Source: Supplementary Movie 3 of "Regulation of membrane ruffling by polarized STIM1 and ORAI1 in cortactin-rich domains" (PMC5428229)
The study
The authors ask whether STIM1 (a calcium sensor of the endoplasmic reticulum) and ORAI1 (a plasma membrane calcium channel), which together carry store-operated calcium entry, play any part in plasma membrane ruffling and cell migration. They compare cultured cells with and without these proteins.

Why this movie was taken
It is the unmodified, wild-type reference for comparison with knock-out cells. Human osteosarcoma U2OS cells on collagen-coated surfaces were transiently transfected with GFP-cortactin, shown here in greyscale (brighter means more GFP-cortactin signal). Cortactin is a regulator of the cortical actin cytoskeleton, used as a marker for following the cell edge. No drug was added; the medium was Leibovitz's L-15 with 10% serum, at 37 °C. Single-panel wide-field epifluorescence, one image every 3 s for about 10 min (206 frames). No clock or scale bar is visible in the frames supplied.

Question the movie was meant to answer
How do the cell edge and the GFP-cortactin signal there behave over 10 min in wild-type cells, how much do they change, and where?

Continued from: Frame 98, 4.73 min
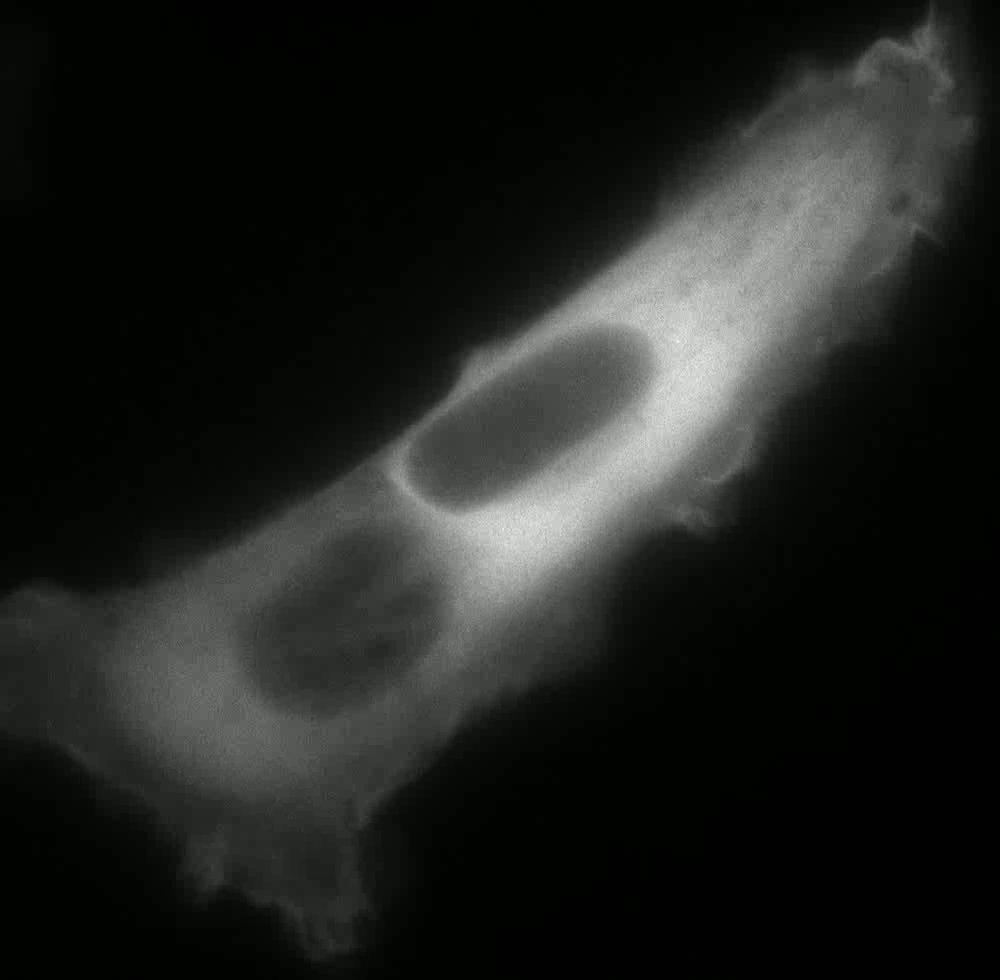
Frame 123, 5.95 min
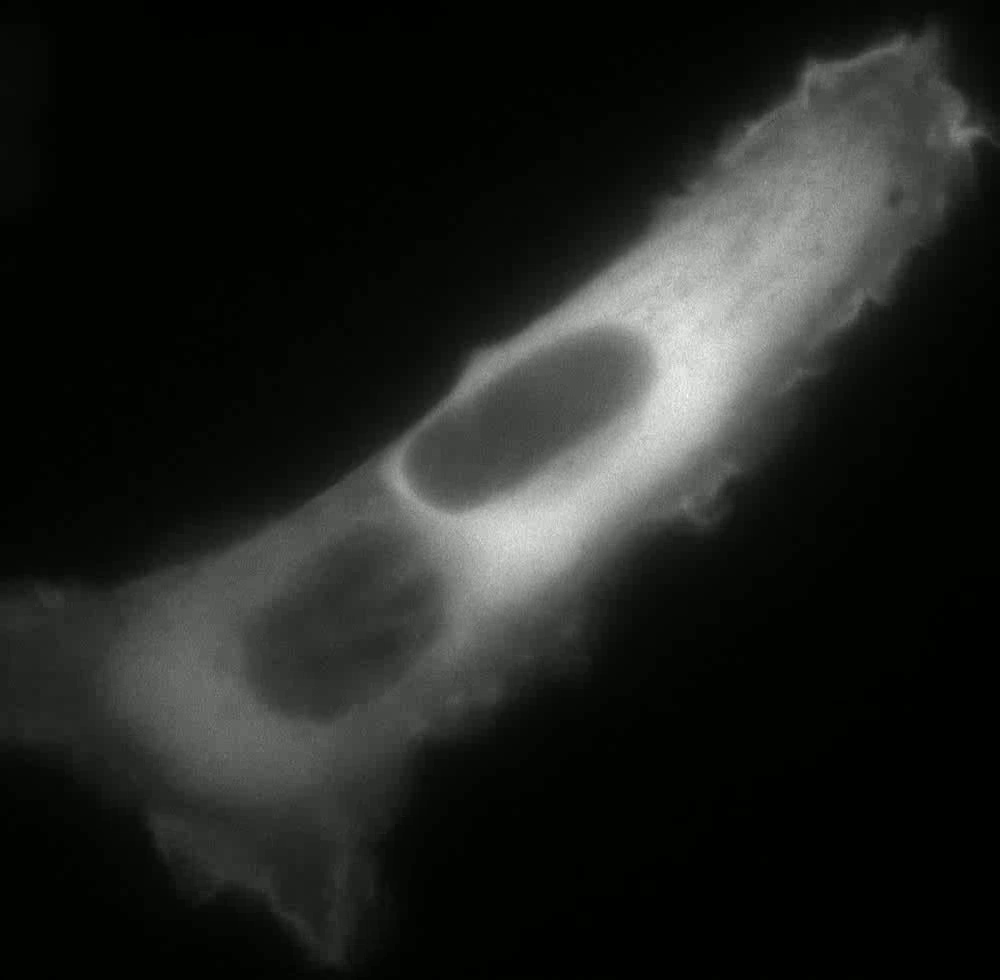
The brighter cell strengthens ruffling down its opposite flank near the tip, leaving only the stretch beside the nuclei quiet. The thin shoulder line already present at 4.73 min sharpens by about 5.0 min, and a second cortactin mark appears nearer the nuclei by 5.22 to 5.32 min. Both lengthen by 5.56 min and join a rim across the tip by 5.95 min, while the apical fold breaks up. Branched-actin assembly has probably started at separate sites that then merged, rather than in one travelling wave. The pointed corner also regains cortactin from 5.56 min and ends in a spike.

The active flank does the reverse: its lamella spreads until about 5.12 min, then draws in from 5.37 min as cortactin marks its retreating edge, consistent with lost adhesion and folding. Beside the nucleus, the curled rim collapses into streaks, while the neighbouring point rolls into a small loop.

The dimmer cell's blunt lobe loses its crinkles, spreads a faint sheet and regains its point by 5.76 min, so its retraction was temporary. On its margin toward the brighter cell, cortactin relights the site of the original streak from about 4.7 min, peaks near 5.3 min and fades again by 5.95 min. The nuclei still barely move.

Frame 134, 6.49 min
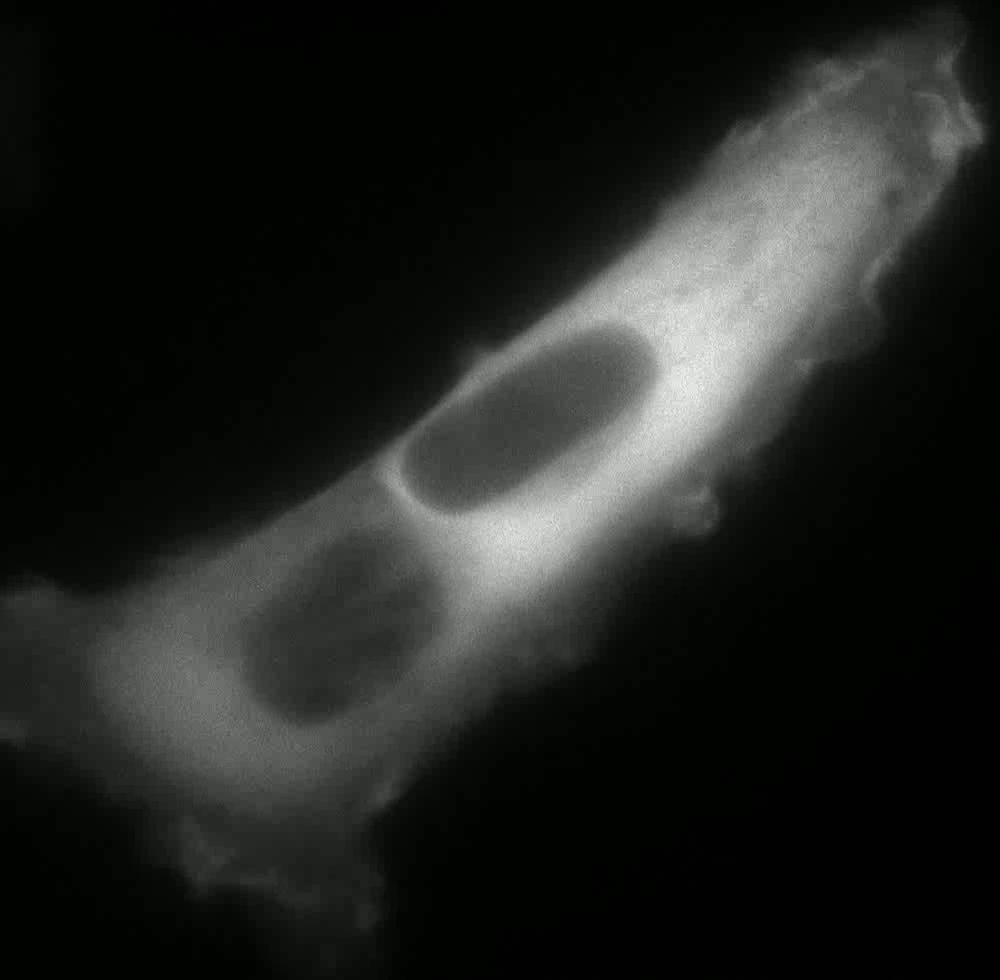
The brighter cell switches its tip back from ruffling to protrusion. Its rim was continuous at 5.95 min, but it now breaks into fragments behind the edge as a thin lamella pushes past the apex, most clearly by 6.49 min. The corner's spike draws in, and cortactin there curls into a bright arched fold, probably membrane rolling back over the lamella.

On the active flank the two phases sit side by side. Cortactin lines the edge below the corner from about 6.15 min and shortens to an arc by 6.49 min. Just beyond it, a rounded lamella bulges out from about 6.29 min with little cortactin at its margin, so neighbouring membrane is still cycling out of step. Beside the nucleus, the loop closes into a compact fold.

The dimmer cell's cortactin-lined point folds back between 6.15 and 6.24 min, leaving a blunt, crinkled crest. Faint lamella remains beyond that crest and extends further by 6.49 min, so a fold is moving inward while thin membrane stays out, rather than the whole lobe withdrawing. A cortactin streak returns on its side margin by 6.24 min, at the same place as the earlier ones. The nuclei hold position.

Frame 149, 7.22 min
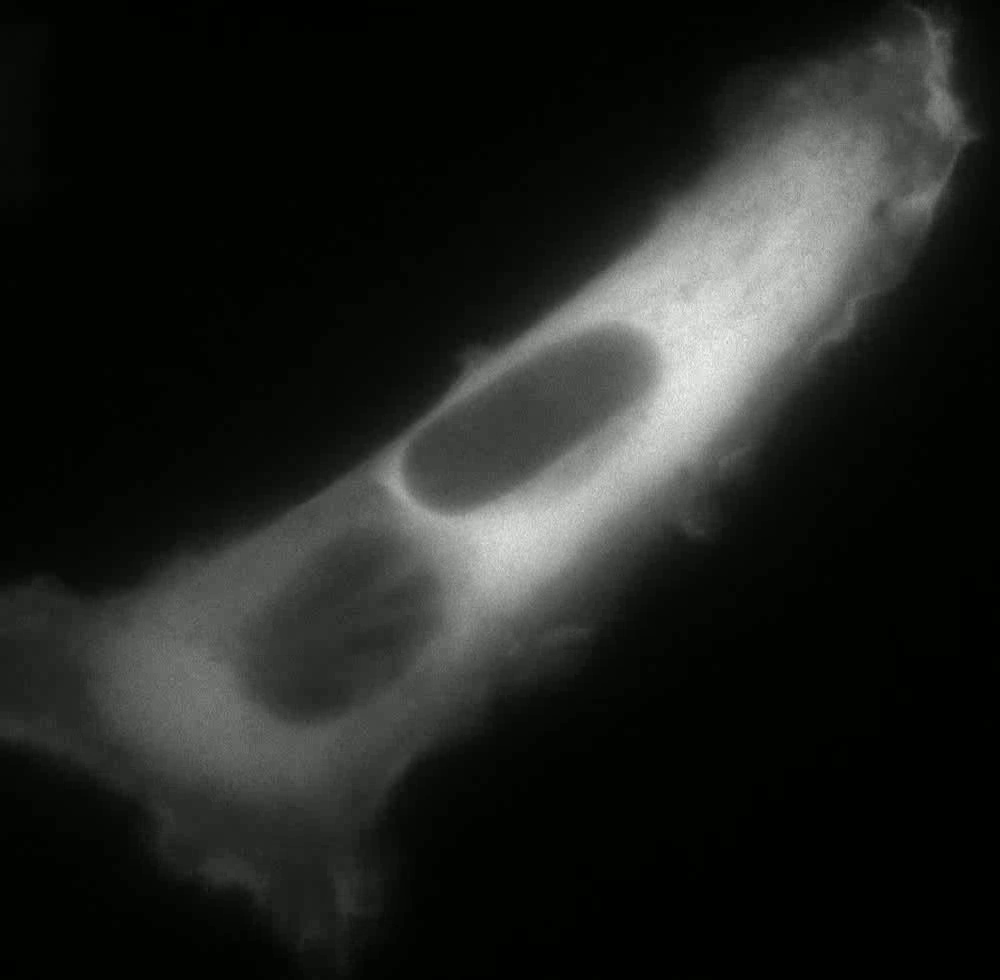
The brighter cell gathers its ruffling around the corner while its neighbouring edges trade phases. Cortactin joins into a line from apex to corner by 6.83 min, thickest at the corner. Meanwhile the fragments on the opposite-flank side of the tip fade into a diffuse sheet, whose edge may be thin or slightly out of focus.

On the active flank, the rounded lamella draws in from 6.73 min and is nearly gone by 6.98 min. Cortactin lines the notch it leaves only afterward, from about 7.02 min, so here retraction precedes the rim, probably as detached membrane folds up. Just below the corner the reverse happens: a streak forms near the dark spot by 6.78 min, then from about 7.02 min smooth lamella pushes past it, leaving it as an inward fold.

Beside the nucleus, the compact fold disperses to a remnant and a new streak appears nearby. The dimmer cell's side-margin streak weakens to about half by 7.02 min without vanishing, a separate cortactin crest forms along the side of its lobe from about 6.68 min, and the lobe extends a narrower point. Both nuclei hold position.

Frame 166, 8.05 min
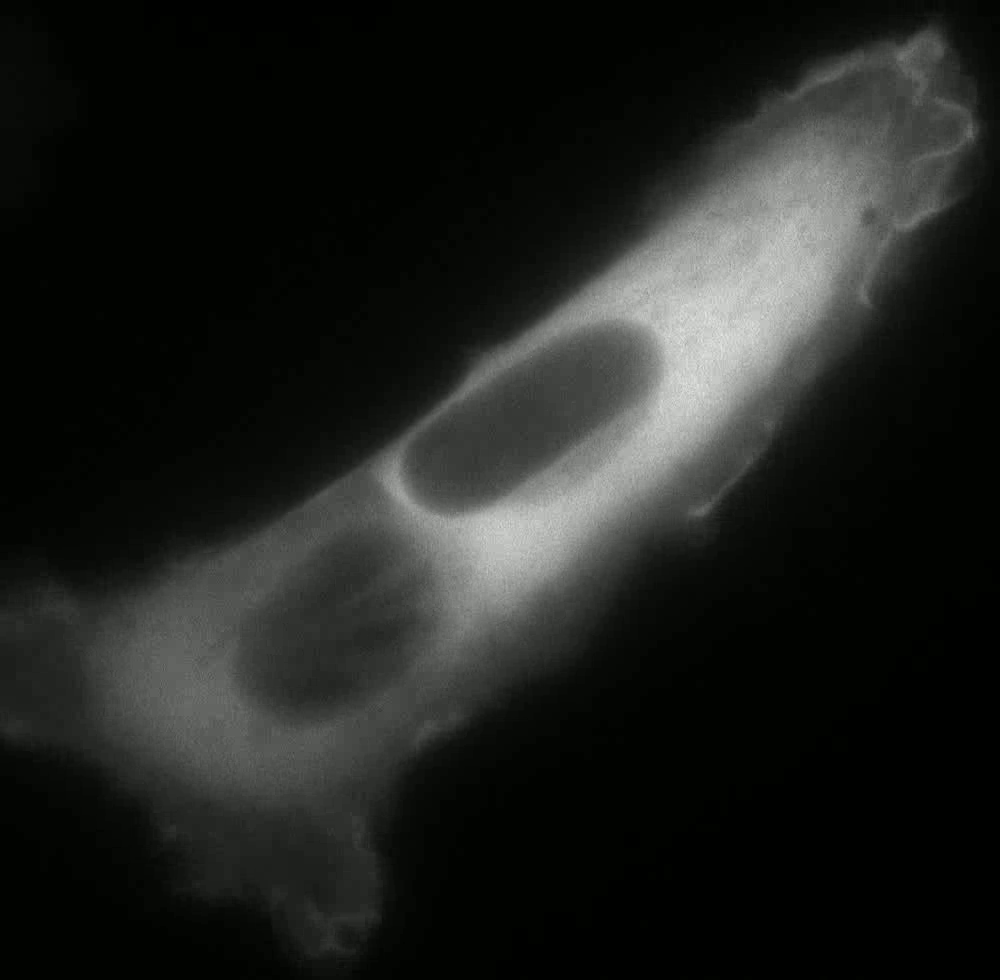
The brighter cell ruffles along both sides of its tip, then protrudes through part of that ruffle. Cortactin joins into a line from the corner down the active flank by 7.51 min, ending in a spike where the lamella beyond has drawn in. From 7.61 min a rounded, cortactin-poor sheet swells past the line's upper part, leaving it as an inward fold. The sheet's lower margin gains cortactin by 7.90 min, probably as its edge stalls and lifts.

On the tip's opposite-flank side, the sheet that looked diffuse regains a cortactin line from 7.51 min, and the apex draws in to a compact knot. Beside the nucleus, smooth lamella spreads from 7.61 min, then its edge draws in and straightens. From 7.90 to 8.05 min a bright corner and separate cortactin spots along that edge join into a thin rim, so visible enrichment again follows protrusion.

The dimmer cell's crest fades and its narrow point retracts from about 7.9 min, curling into a small ring, possibly a closing ruffle; uptake is not shown. The streak on its margin toward the brighter cell strengthens again around 7.6 min and is still visible. The nuclei hardly move.

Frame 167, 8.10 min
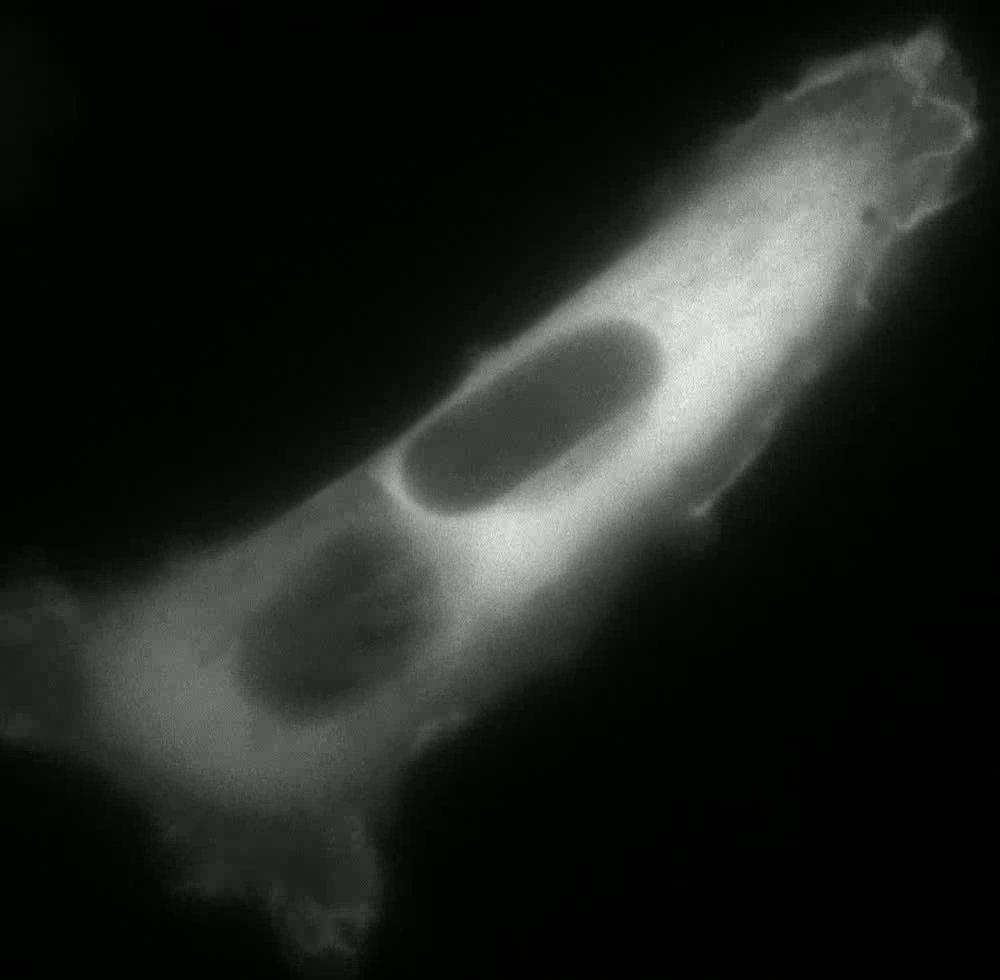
The cells barely change over these 3 s, so edge remodelling here runs more slowly than a single frame interval: folds and rims take roughly ten seconds or more to form or disperse. The brighter cell keeps its knot at the apex, the cortactin line at the corner, the sheet margin and spike on the active flank, and the thin rim beside the nucleus, all in nearly the same places. The inward fold just below the corner looks slightly fainter, which may be the start of its dispersal, as earlier folds did once lamella had passed them. Just past the near end of the nuclear rim, a small, faint bulge of lamella is visible.

The dimmer cell's small ring is less distinct, so I would not yet call it a closing ruffle; it could equally be a loose fold slipping slightly out of focus. The cell body looks about 7% brighter, but only because the preceding frame had dipped by about 4%; that is illumination flicker, not cortactin redistribution. Both nuclei hold position.

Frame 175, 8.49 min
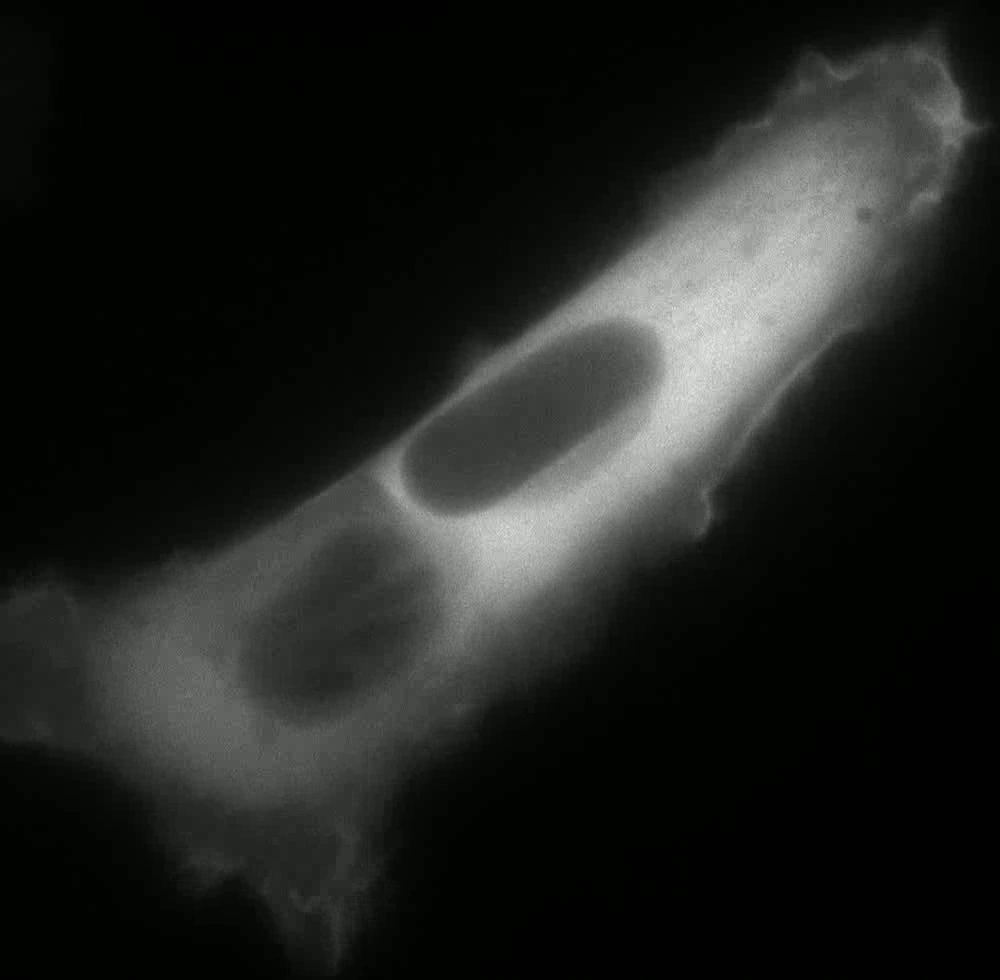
The brighter cell now ruffles most strongly beside its nucleus, where a long cortactin rim is completed. Separate spots along the straightened edge fuse with the line by 8.24 min, and the rim then lengthens toward the far end into a long, continuous edge by 8.44 min. Branched-actin assembly has probably started at several sites and filled the gaps, although straightening or folding of the edge could contribute. At the rim's near end, the small lamella bulge that began by about 8.1 min gains a curled cortactin margin by 8.20 min.

Further along the flank, the spike fades by 8.24 min and faint lamella spreads there, while the rounded sheet below the corner draws in, leaving a short cortactin streak. The apical knot opens into an arched rim, the corner thickens and extends a spike, and the opposite shoulder's line buckles into scallops.

The dimmer cell loses its margin streak, and its lobe narrows as its point re-extends. Its ring disappears without visibly closing, which weakens the closing-ruffle idea. Both nuclei hold position.

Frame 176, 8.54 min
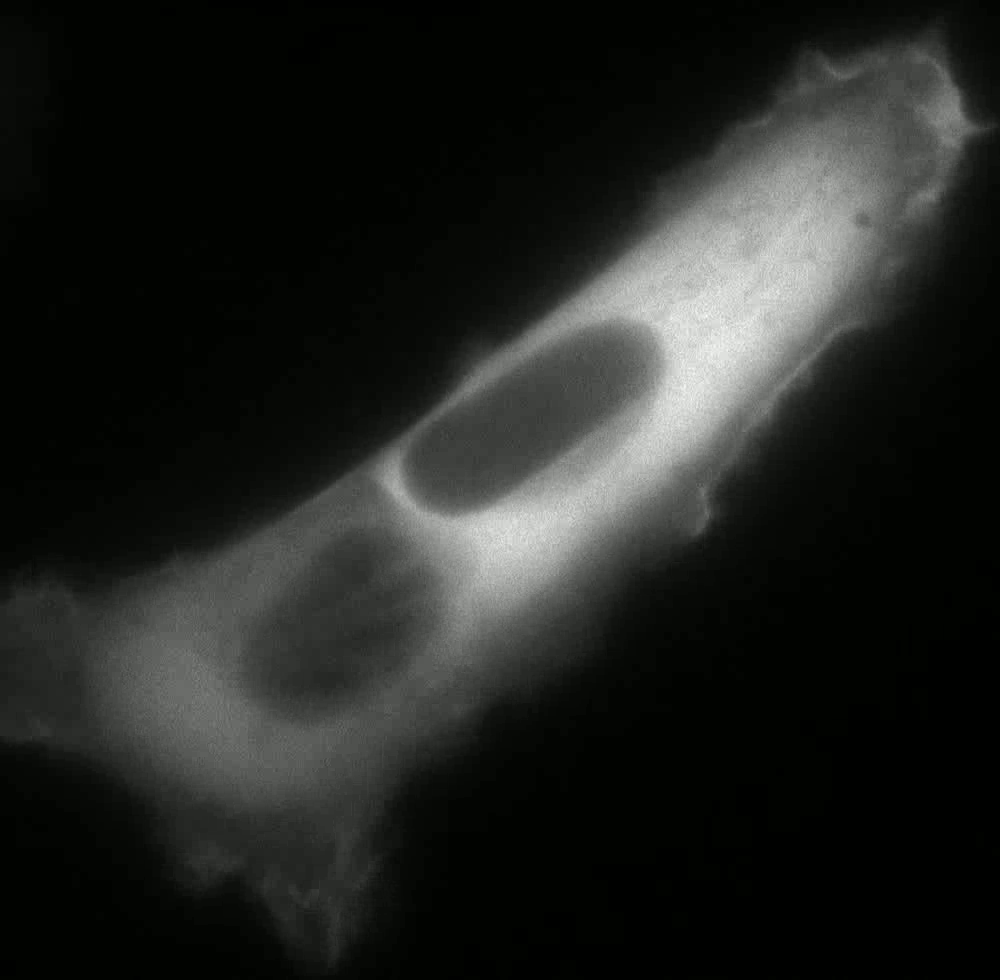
Little changes over these 3 s, which again puts edge remodelling on a slower scale than one frame. The brighter cell keeps its ruffles in place: the arched rim at the apex, the scallops on the opposite shoulder and the curled margin of the small lobe beside the nucleus all persist.

The clearest difference is in the long cortactin rim beside that nucleus. Its stretch nearest the small lobe becomes fainter and more irregular, while its far half stays a sharp line. The rim may be starting to break up, as earlier ones did when branched actin was probably dismantled or lamella pushed past, but one frame cannot separate this from a slight tilt or focus shift of the fold. The short streak below the corner also looks more diffuse.

The cell body brightens by about 7%, but this only reverses a one-frame dip, so it is illumination flicker rather than cortactin redistribution. The dimmer cell's lobes and both nuclei hold position.

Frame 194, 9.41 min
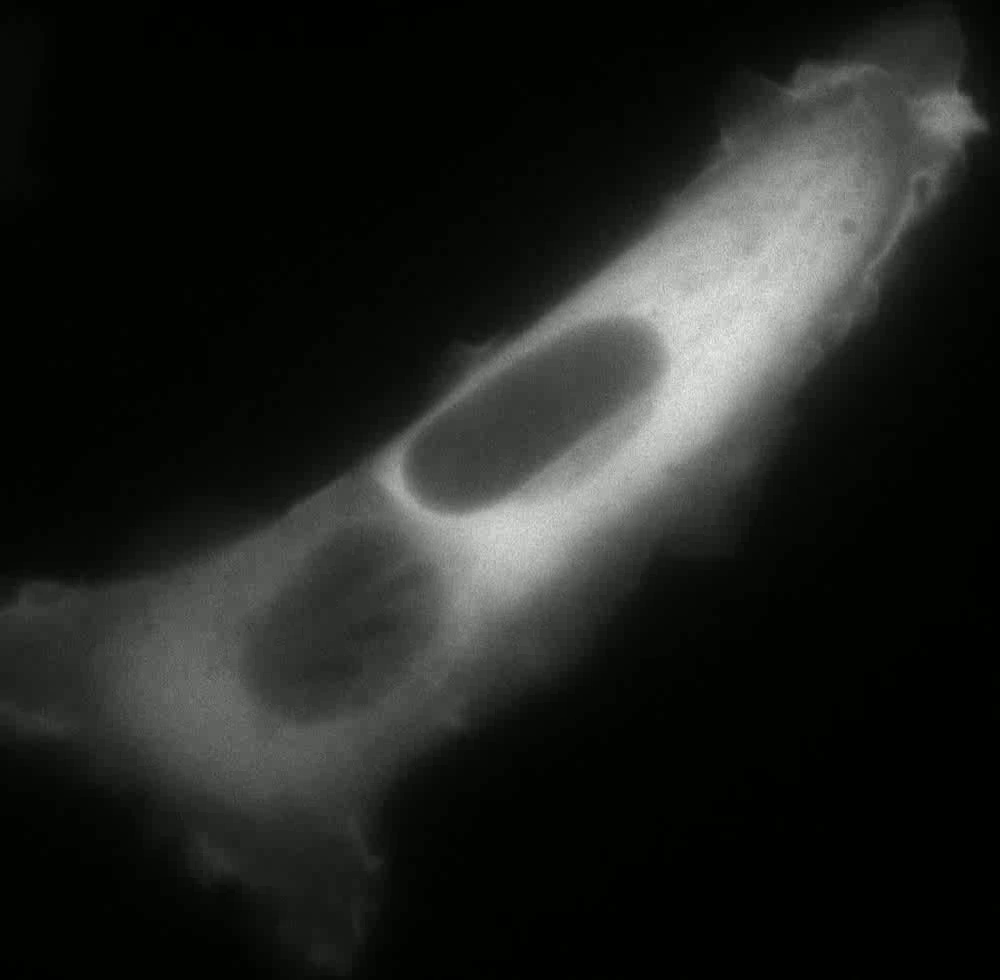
The brighter cell loses its ruffle beside the nucleus and starts a separate one nearer the tip. The breakup of the long rim is now plain: its near half is gone by 8.68 min and a short streak remains at 8.98 min. The small lobe's curl shrinks and disappears, and a broad, faint lamella spreads there by 9.12 min. Meanwhile cortactin lines the edge nearer the corner from 8.73 to 8.83 min, while the far half of the old rim is still present and a gap lies between them, so branched-actin assembly probably restarted rather than travelled. At its corner end this line curls by about 8.8 min into a small ring around a dark centre that persists and edges inward. It could be a standing fold or a closing ruffle, and nothing here shows fluid being taken up.

At the tip, the shoulder scallops merge into an arch and the corner fold condenses into a dense patch by 9.27 min. A large, cortactin-poor sheet pushes beyond both folds, leaving them behind the edge.

The dimmer cell's point draws in by 8.83 min, then the lobe widens as lamella passes its fading crest. Its other lobe regains rims. Both nuclei hold position.

